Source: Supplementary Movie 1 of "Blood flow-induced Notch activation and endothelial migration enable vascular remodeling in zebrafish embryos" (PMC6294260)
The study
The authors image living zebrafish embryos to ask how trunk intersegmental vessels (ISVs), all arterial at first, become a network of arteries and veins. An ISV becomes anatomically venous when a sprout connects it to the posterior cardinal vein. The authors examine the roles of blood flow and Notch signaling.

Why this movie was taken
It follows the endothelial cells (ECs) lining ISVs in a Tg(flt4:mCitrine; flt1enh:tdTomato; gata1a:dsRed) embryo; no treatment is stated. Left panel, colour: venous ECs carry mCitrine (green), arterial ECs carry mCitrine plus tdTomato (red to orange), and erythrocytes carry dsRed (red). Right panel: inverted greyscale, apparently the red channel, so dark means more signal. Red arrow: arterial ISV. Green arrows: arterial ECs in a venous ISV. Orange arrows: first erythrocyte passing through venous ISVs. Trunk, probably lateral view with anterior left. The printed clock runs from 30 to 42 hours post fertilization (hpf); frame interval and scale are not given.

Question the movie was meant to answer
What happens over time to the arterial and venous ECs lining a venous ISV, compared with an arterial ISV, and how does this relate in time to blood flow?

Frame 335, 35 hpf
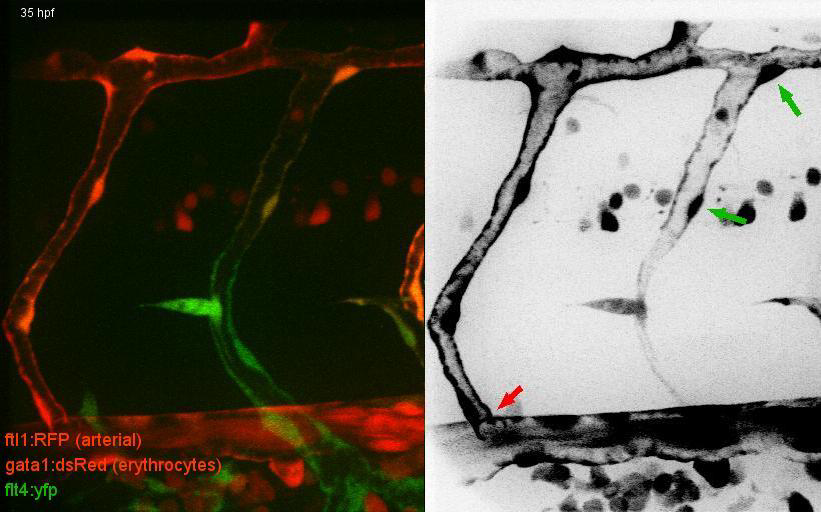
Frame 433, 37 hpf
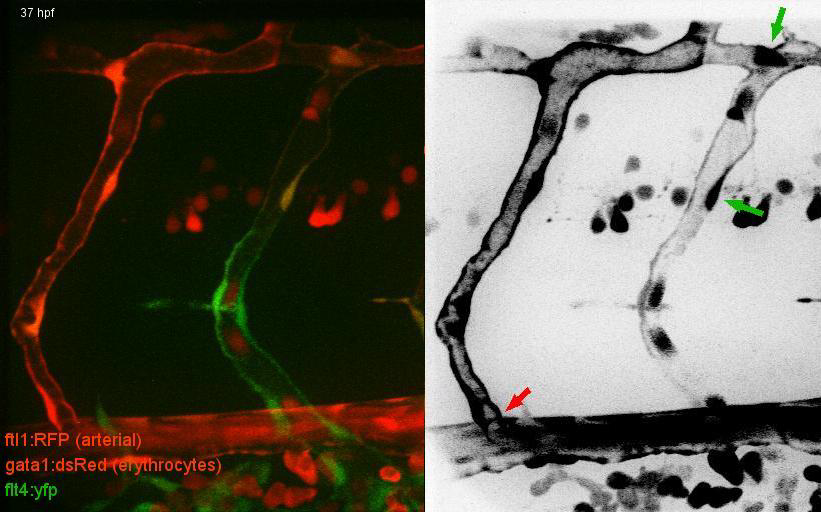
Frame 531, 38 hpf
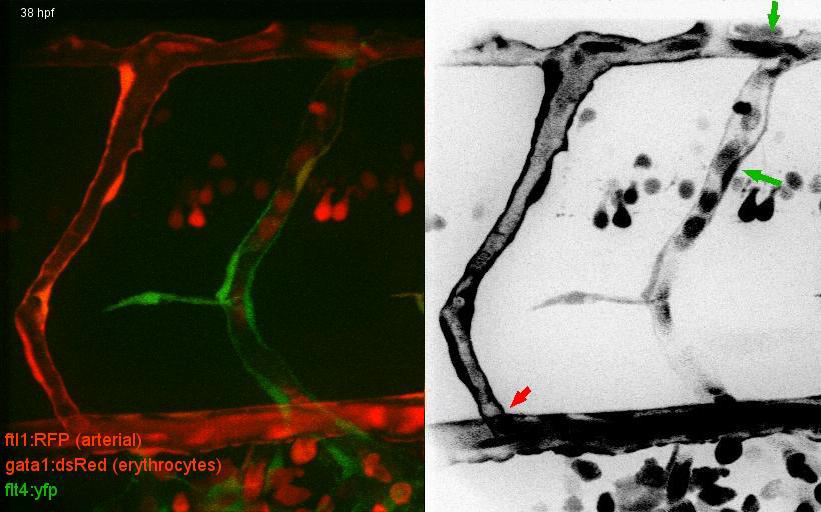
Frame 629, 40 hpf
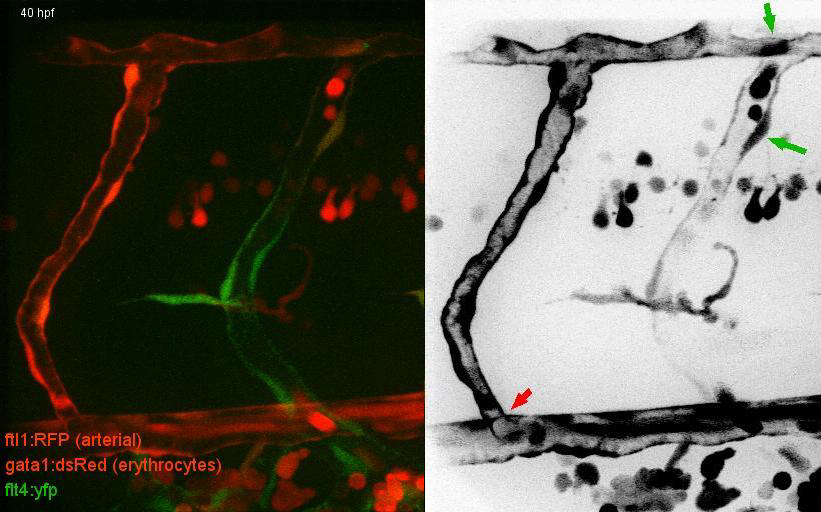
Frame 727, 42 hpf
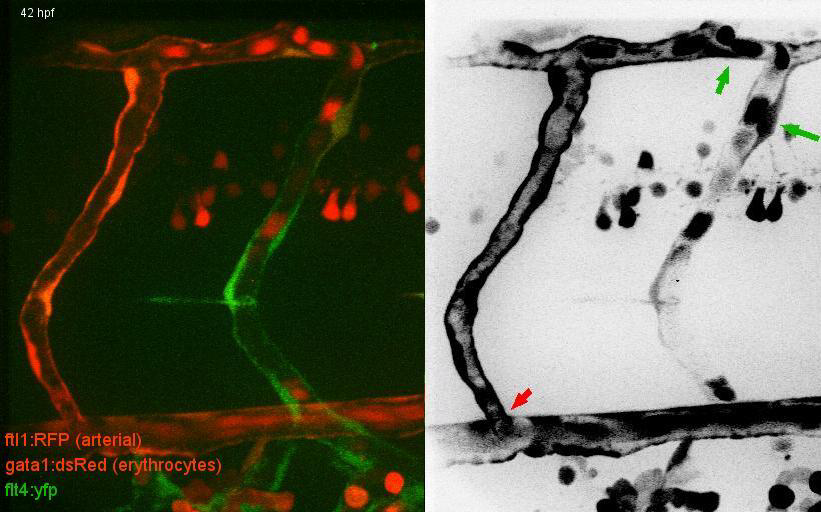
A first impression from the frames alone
A venous EC moves out along the horizontal myoseptum and then appears to return to the vein. Seen: a thick mCitrine-rich outgrowth is present from 35 hpf, a cell body lies well away from the bend with a stalk still attached by 37-38 hpf, and by 42 hpf only a stub remains while the signal at the bend is strong. Established: flt4-positive cells at this level can become parachordal lymphatic precursors. Inference: the cell may have reversed a lymphatic-like exit, which would mean commitment is still open after the body leaves the wall, or it may be a vein cell testing the path. Several changes coincide with shifts of view or brightness, so return is probable but not certain.

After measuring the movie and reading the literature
Cell's apparent return to vein is not shown
In one zebrafish embryo a vein-lining cell extends out of a trunk vein along the muscle boundary, but its final disappearance looks like fading in place after an imaging change, so the movie does not show that it went back into the vein.

The test that would settle this, following the nucleus through full stacks, cannot be run. Two results also weigh against an artefact alone: without any break, brightness shifts from 67 to about 41 px from the wall during frames 515-635, and the fading shared with a neighbouring process proved to be only a shared trend, absent after detrending.

The outgrowth itself is real, in one cell of one embryo. It extends from the bend of the venous intersegmental vessel along the horizontal myoseptum, and by 37-39 hpf its brightest part lies about 74 px from the wall. Processes at the bend begin by frame 65; the sudden thick outgrowth at 335 is a change of view.

The return is not shown. Outgrowth signal jumps within one kept-frame interval at 149, 335, 443 and 645. The movie has two episodes in which the body fades while the bend is bright. One, at 385-441, is undone at 443: the body is again far out. The other is the claimed return. There the middle of the outgrowth drops at once at 645, while vein and background brighten. What remains then fades nearly in place: its centroid stays at x=166-176 until frame 741, and a dim lobe is detectable at 155-171 in 11 of 12 windows from 653 to 741. That lobe is weak, so it shows that part of the cell is still out, not that all of it is. The bright cell at the bend was there, beside the displaced body, from about frame 405, which meets half of the first reader's refuting condition.

The inward shift before 643 stays open. The distal lobe moves only from 150 to 162, while a second lobe appears at the wall and moves outward before merging. A partial back-shift, a second cell, a division or changing depth could each do this.

A reset of depth and gain is my inference; no metadata confirm it. Lymphatic identity is likewise inferred from place and label.

Such outgrowths are ordinary: the paper's stills of this movie show it, and controls at 60 hpf show similar ones, without comment in the text searched. Lymphangioblasts emerging from remodelled veins are described in PMC6737902. Return was seen in 0 of 4 other movies, a weak negative because only one could have shown it. The exit is known, and the return, the only new part, lacks support.

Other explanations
1. Partial back-shift of the body along its stalk, tip still out, about 18%. For: centroid 67 to 41 px, distal band 5-7 by 609-639. Against: distal lobe itself moves only 12 px; the new lobe starts at the vein side and moves outward.
2. Second cell entering the stalk, or division, giving two lobes at 573-609, about 8%. Cannot be tested without nuclei.
3. Full return into the wall, about 7%. For: only a stub at 42 hpf. Against: centroid does not move to the wall at 645-741; bend cell already there.
4. Bleaching alone, about 2%. Against: sudden recoveries at 335 and 443.

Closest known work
Nearest, opened: PMC6737902 (passages): lymphangioblasts can occasionally emerge and disconnect from an ISV already turned into a vein, crediting Isogai et al. 2003 (not opened). Same: exit at a remodelled vein. Differs: no return in passages read. Left as new: only the return, which is not shown here.
PMC7904002 (passages): HM lymphangioblasts connected to venous ISVs, more often after vash1 knockdown. Differs: perturbation, no return.
PMC8205915 (passages): sprouts that emerge from the cardinal vein but form neither vein nor lymphangioblast. Differs: sprout classes at the cardinal vein; no return from the HM.
PMC9042226: abstract only.
Five searches found no report of return; titles and abstracts only, so weak.

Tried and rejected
Neighbour-process correlation as depth control: rejected, disappears on detrending. Frame-difference splice scan: finds 149 and 335 only; 443 and 645 needed local signal. Fixed regions of a check: unreliable away from each step because the view shifts. Superficial red objects as depth witness: inconclusive. Movie 3 nuclei: identity tracking not possible. Sharp body/stalk edge as cell border: codec blocks.

